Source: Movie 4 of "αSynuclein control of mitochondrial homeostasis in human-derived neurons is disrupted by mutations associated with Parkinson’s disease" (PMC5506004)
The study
The authors grow neurons from human pluripotent stem cells, overexpress wild-type αSyn or the Parkinson's disease variants A30P or A53T, and examine the transport and shape of mitochondria in axons.

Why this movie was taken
It is one of four matching live recordings (mCherry control, wild-type, A30P, A53T) used to make kymographs and track mitochondria. This one is the A53T condition according to its heading; one sentence of its legend says A30P, probably a copying slip. Neurons derived from human embryonic stem cells were co-transfected with an αSyn vector and mito-GFP, a GFP targeted to mitochondria. Only the mito-GFP signal appears to be shown, as dark objects on a white background; αSyn itself is not visible. Single panel showing mitochondria along an axon; which end is nearer the cell body is not stated. One frame every 3 s for 150 s; the printed clock runs from 00:00 to 02:30 (min:s). Scale bar (black, top right) 10 µm.

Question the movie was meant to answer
How do individual mitochondria in the axon behave over 150 s when A53T αSyn is overexpressed: do they move, in which direction and how far?

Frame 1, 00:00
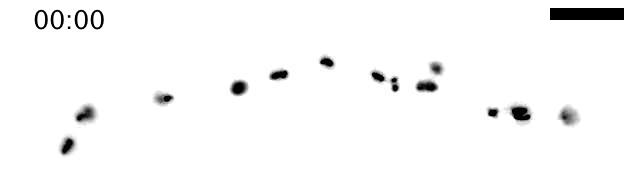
This axon carries its mitochondria as separate organelles strung along a microtubule track. Mito-GFP marks only the mitochondria, so the axon itself is inferred from the gently arched row they form, and αSyn cannot be seen. In axons generally, kinesin-1, coupled through Miro and TRAK adaptors, carries mitochondria toward the tip and dynein brings them back toward the cell body. Many sit docked, for example on syntaphilin, supplying ATP and buffering calcium locally. αSyn binds acidic lipid membranes, and other work links its excess to altered microtubules, motor traffic and mitochondrial fission and fusion. The recording asks whether mitochondria still travel when A53T is overexpressed.

At the start, roughly a dozen mitochondria or small clusters are spread over about 70 µm, with empty stretches of several micrometres between most of them. They are short rods or round bodies, about 1–2.5 µm long, with no long tubules. Axonal mitochondria are normally short, so this alone does not show A53T-driven fragmentation. Several entries look composite, such as a compact body beside a fainter, diffuse one near one end; the diffuse partner is probably out of focus, and touching organelles cannot be told from fused ones. One still frame cannot separate docked from moving mitochondria, and the axon's polarity is unknown, so any movement can't yet be called anterograde or retrograde.

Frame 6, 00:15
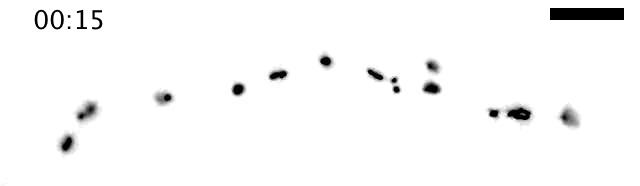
Over these 15 s the axon's mitochondria mostly hold their stations, and none makes a sustained run. Motor-driven axonal mitochondria generally travel at about 0.25–1 µm/s (PMC8077471), so uninterrupted transport would have covered about 4–15 µm. Here most bodies shift by about half a micrometre or less, which fits docked or stalled organelles jostling in place, though a longer pause between runs is still possible.

The clearest change is local: the two-lobed mitochondrial body beneath a fainter neighbour becomes a single compact mass by 00:06, its centre ending about 0.7 µm from its start. The faint neighbour meanwhile drifts a similar distance the opposite way, so the axon is not simply sliding as a whole. The trailing lobe has probably been drawn onto its partner by a brief motor pull, but overlap, rotation or fusion would look alike because both carry the same mito-GFP.

The rod beside the two small round mitochondria stretches from about 1.9 to 2.5 µm, its end toward the arch's crest advancing about 0.7 µm, probably under motor pull on one end. The large round mitochondrion near the other rod tightens from about 1.9 to 1.6 µm across; compaction or refocusing could do this. The large cluster settles into a flatter line along the axon. Without a control, this stillness cannot be attributed to A53T.

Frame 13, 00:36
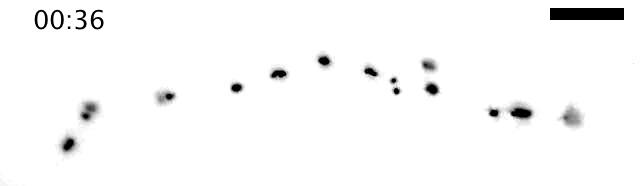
The mitochondria still stay at their stations: none makes a sustained run in these 21 s, and gaps between them barely change, so docking or stalling now looks likelier than a brief pause. What continues is reshaping in place. The stretched rod beside the two small round mitochondria moves like an inchworm: its far end, toward the crest, advances about another 0.5 µm by 00:24 or so, and its near end then draws in by about 0.9 µm, mostly from 00:21 to 00:30. It lengthens slightly to about 2.6–2.7 µm, then shortens to 1.9 µm, having shifted toward the crest. Motor pull at the front followed by release of a tether behind is a probable cause, though tilting out of focus could look similar. No separate fragment appears, so this is not visible fission.

The compact body below the faint neighbour shows a small side lobe at 00:18 only, then bends and rounds up by 00:36. This weakens fusion as the reading of its earlier merging; overlap or folding is at least as likely. Near the other end, a small mitochondrion stands clear of its diffuse partner around 00:24–00:30, then draws up beneath it, suggesting two organelles in loose contact.

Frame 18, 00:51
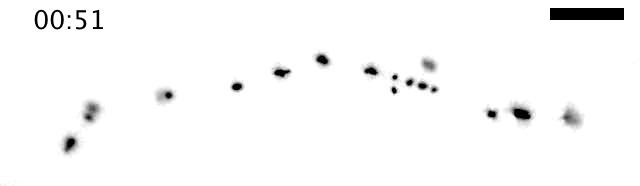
One site on the axon now becomes active: the compact mitochondrial mass below the faint neighbour comes apart into three small round mitochondria. A small body buds from its edge at 00:45 and is clear of it by 00:48, left near the original site while the larger part shifts about 1.1 µm toward the pair of small round mitochondria. By 00:51 that larger part has itself split: its rear piece stays, and its leading piece goes on, the front having advanced about 1.2 µm in each 3 s interval, roughly 0.4 µm/s. That speed fits motor-driven transport, though its direction relative to the cell body is unknown.

Motor pull probably strings the pieces out along the track. Whether Drp1-type fission cut one organelle, or touching mitochondria simply separated, cannot be settled, because the matrix GFP was too dense to show internal boundaries. Separation fits the earlier lobed, merging shapes, but fission, even after brief fusion, remains possible.

At 00:51 the nearer member of the stacked pair also steps about 0.4 µm away from its mate, and the small mitochondrion beside the large cluster, on the side facing the active site, is displaced about 0.5 µm away from the cluster. The others stay at their stations, so the axon can still support short movements despite the general stillness.

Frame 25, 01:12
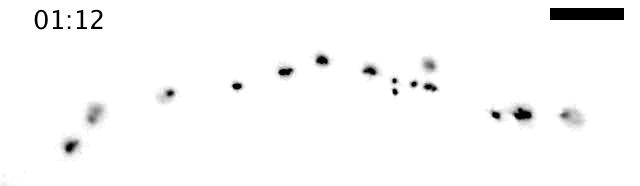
The burst of movement at the fragmented site does not turn into transport. The leading small mitochondrion advances about another 0.6 µm toward the stacked pair by 00:54, then reverses roughly 1 µm by 00:57 (about 0.35 µm/s) and stops. The middle body then closes on the one left behind, and by 01:06 the two are touching again as a lobed body. Opposing kinesin and dynein on one cargo could cause such a reversal, as could recoil against a tether. The renewed contact favours loosely associated organelles over a clean division, but fission followed by re-contact remains possible, and contact is not proof of fusion.

The stacked pair draws together again, its spacing falling from about 1.8 to 1.5 µm, mostly between 01:00 and 01:03. The rod nearest the arch's crest creeps about 0.5 µm toward it. The small mitochondrion beside the large cluster snaps back to its site by 00:54, undoing its 0.5 µm displacement, and then holds; such an immediate return looks like an elastic tether rather than a run. The other mitochondria hold station; the fading of the diffuse bodies is probably defocus or bleaching. Movement therefore occurs here, but with almost no net travel.

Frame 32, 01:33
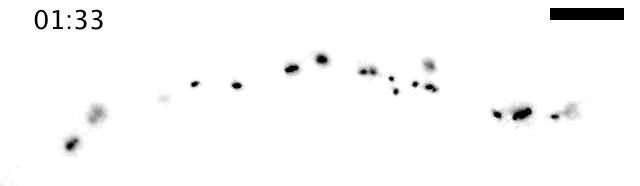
Two small mitochondria now undergo short, probably motor-driven runs in opposite directions along this axon, each toward the middle of the row. The one near the large cluster goes first: it emerges from a diffuse body by 01:15 and has moved about 2 µm toward the cluster by 01:18 (roughly 0.35 µm/s), then pauses and drifts back about 0.9 µm, mostly after 01:30. The other, beside the diffuse body between the crest and the axon segment's lower end, leaves after 01:15, covers about 2.2 µm between 01:18 and 01:24 (roughly 0.4 µm/s), then slows to a creep, ending about 3.7 µm away. This longer run is the largest displacement so far, and both departures support loosely associated organelles. If microtubule polarity is uniform, as is usual in axons, one run is anterograde and the other retrograde, but which is unknown.

The rod flanking the crest on the longer runner's side advances about 0.9 µm toward it, mainly after 01:27. Across the crest, another rod resolves into two lobes by 01:30; stretching, separation and early fission remain possible. The stacked pair spreads again to about 1.9 µm, so its earlier approach was reversible. The small mitochondrion on the far side of the large cluster jumps 0.6 µm away at 01:18 and is back at 01:21, again as if tethered. Most others stay put.

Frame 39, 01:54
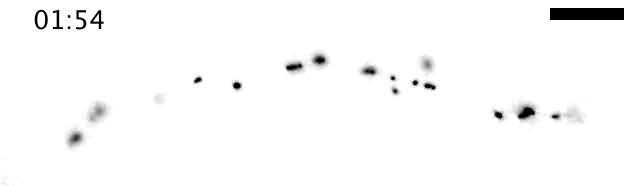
Both short runs have now ended, and the axon returns to slow, local movement of its mitochondria. The longer runner wobbles about its new position and stands another 0.7 µm or so farther on at 01:54, while the one near the large cluster stops drifting back and holds. Loss of motor engagement or renewed tethering could each end a run, but neither is visible here.

The two-lobed rod beyond the crest parts furthest at 01:36, when its lobes lie about 1.5 µm apart with little signal between them. They then close up, and by 01:54 only a shallow notch remains. This weakens completed fission and favours flexing or two organelles in contact, although division followed by renewed contact cannot be excluded and slight defocus could hide a gap. The large cluster draws in its end nearest the small neighbour by about 0.7 µm, mostly by 01:48, and its other end then advances about 0.4 µm, probably through uneven pulling on associated organelles. The mitochondrion at the crest and the rod on the longer runner's side close their gap by about 0.7 µm. The mitochondrion at the lower end shifts about 1 µm toward its diffuse neighbour. Most others stay docked or stalled.

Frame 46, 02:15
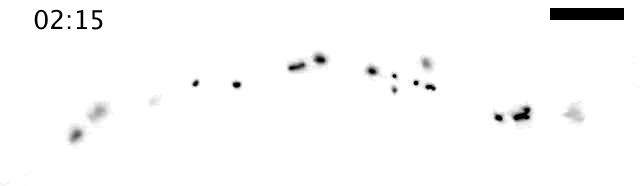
The shorter runner, on the side of the large cluster facing the diffuse body, now reverses its earlier run and returns to the diffuse body it came from. It holds until 01:57, then moves about 1.3 µm by 02:00 (roughly 0.4 µm/s), slows as it overlaps the diffuse body, and is no longer distinct by 02:12–02:15. That speed suggests active, probably motor-driven transport, so its earlier halt was a pause rather than lasting capture. It most likely slipped out of focus with its partner; fusion is possible, but the fading signal does not show it.

The large cluster rearranges abruptly between 02:12 and 02:15, resolving into a flat rod with a lobe above it. Flexing or sliding of associated organelles could cause this, aided by a focus change. The longer runner shifts only about 0.5 µm, mainly across the row, by 02:00 and then stays. Most others hold station: this axon still permits runs, but they are brief and reversible.

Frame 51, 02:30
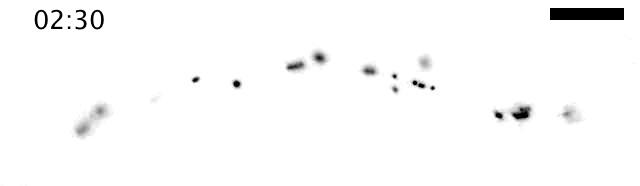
The axon ends the recording as it has behaved throughout, with its mitochondria making small, local shifts rather than sustained runs. By 02:18 the two-lobed body beneath the faint neighbour separates again: its inner member moves about 0.7 µm in 3 s and creeps on by another 0.3 µm to sit beside the former leading piece, leaving the outer one behind. This change of partner supports loosely associated organelles over lasting fusion, though an earlier fission is not excluded.

Within the diffuse body beyond the large cluster, a compact spot is distinct again from 02:21, where the returning runner had faded. It is probably the same mitochondrion coming back toward focus, which weakens fusion as the reason it disappeared.

At the lower end, the mitochondrion creeps toward its diffuse neighbour, then jumps about 0.6 µm between 02:27 and 02:30 until their signals meet. A short motor pull is likely; contact or overlap does not show fusion. The longer runner shifts about 0.5 µm across the row, probably as the axon or a tether flexes. The large cluster keeps its rod-and-lobe arrangement.

Over 150 s, most mitochondria stay docked or stalled, and the few runs span only a few micrometres. Motors can evidently still engage, but one axon of unknown polarity cannot establish an A53T effect or a directional bias.

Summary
This axon keeps its mitochondria as short, separate organelles, mostly docked or stalled, with brief displacements probably driven by kinesin and dynein. Until 00:36 they jostle and change shape in place; one rod stretches toward the crest, then draws in its rear. Between 00:45 and 00:51 the compact mass beneath the faint neighbour separates into three small bodies. Its front advances at about 0.4 µm/s, then reverses by 00:57, and two pieces touch again by 01:06. Their partnership changes by 02:18, which favours loose association over lasting fusion.

Between 01:12 and 01:24 two mitochondria leave diffuse partners in opposite directions. The one near the large cluster goes first, covers about 2 µm, pauses, and returns from 01:57 to about 02:12; a spot reappears at its old place from 02:21. The other, between the crest and the lower end, stops near 4 µm from its start and stays. Elsewhere, the lower-end mitochondrion creeps about 3 µm and reaches its neighbour by 02:30, while others barely move. No long-distance transport or unambiguous fission or fusion is seen.

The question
The movie answers partly. In this axon, mitochondria move, but mostly over short distances. Most end within about 2 µm of where they began. The main exceptions are the longer runner (about 4.5 µm in all, 3.7 µm of it at 01:15–01:33), the rod flanking the crest (about 2.5 µm, slowly) and the lower-end mitochondrion (about 3 µm). The out-and-back traveller shows little net movement; compare 01:12, 01:54 and 02:30. Runs go both ways along the axon, but cannot be called anterograde or retrograde because the cell-body end is not stated.

The matching recordings each contain a longer run: about 8 µm in the mCherry control, 15 µm in 27 s with wild-type αSyn and about 24 µm in 18 s with A30P. The control and wild-type axons also hold tubules of 4 µm or more, absent here. This fits reduced transport with A53T, as reported for neurons derived from SH-SY5Y cells (PMC5315729), but one axon per condition cannot establish it: most mitochondria are still in the control too. The legend's A30P slip leaves slight doubt about the variant.

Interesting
1. Small mitochondria part, re-touch and change partners (00:48–02:18). This could reflect tethering or transient "kiss-and-run" fusion, known in other cells (PMC3359327); I am confident of the separations but unsure of the mechanism. Photoactivating matrix GFP in one body would test content exchange, and Drp1 labelling would test fission.

2. A mitochondrion travels about 2 µm, waits, then returns to its diffuse starting partner (01:12–02:12). On the other side of the large cluster, a small one is twice displaced about 0.5 µm for a single frame (00:51, 01:18) and snaps back. The returns are clear; preferred docking or elastic tethering is a guess from few events. Co-imaging syntaphilin or ER, with longer z-stack recordings, would show whether returns exceed chance.

3. Several mitochondria creep toward the crest: the crest mitochondrion and the rod flanking it narrow their spacing from about 6.7 to 3.5 µm, the rod across the crest shifts about 1.4 µm the same way as the crest mitochondrion, and the lower-end mitochondrion also moves crestward. The round body next to the flanking rod stays within about 0.6 µm, so stage drift is not the cause. Slow motor pulling, or local bending or slackening of the axon, could do this. The drift is well supported, its cause uncertain. Membrane and microtubule markers would separate these, as would motor inhibition.

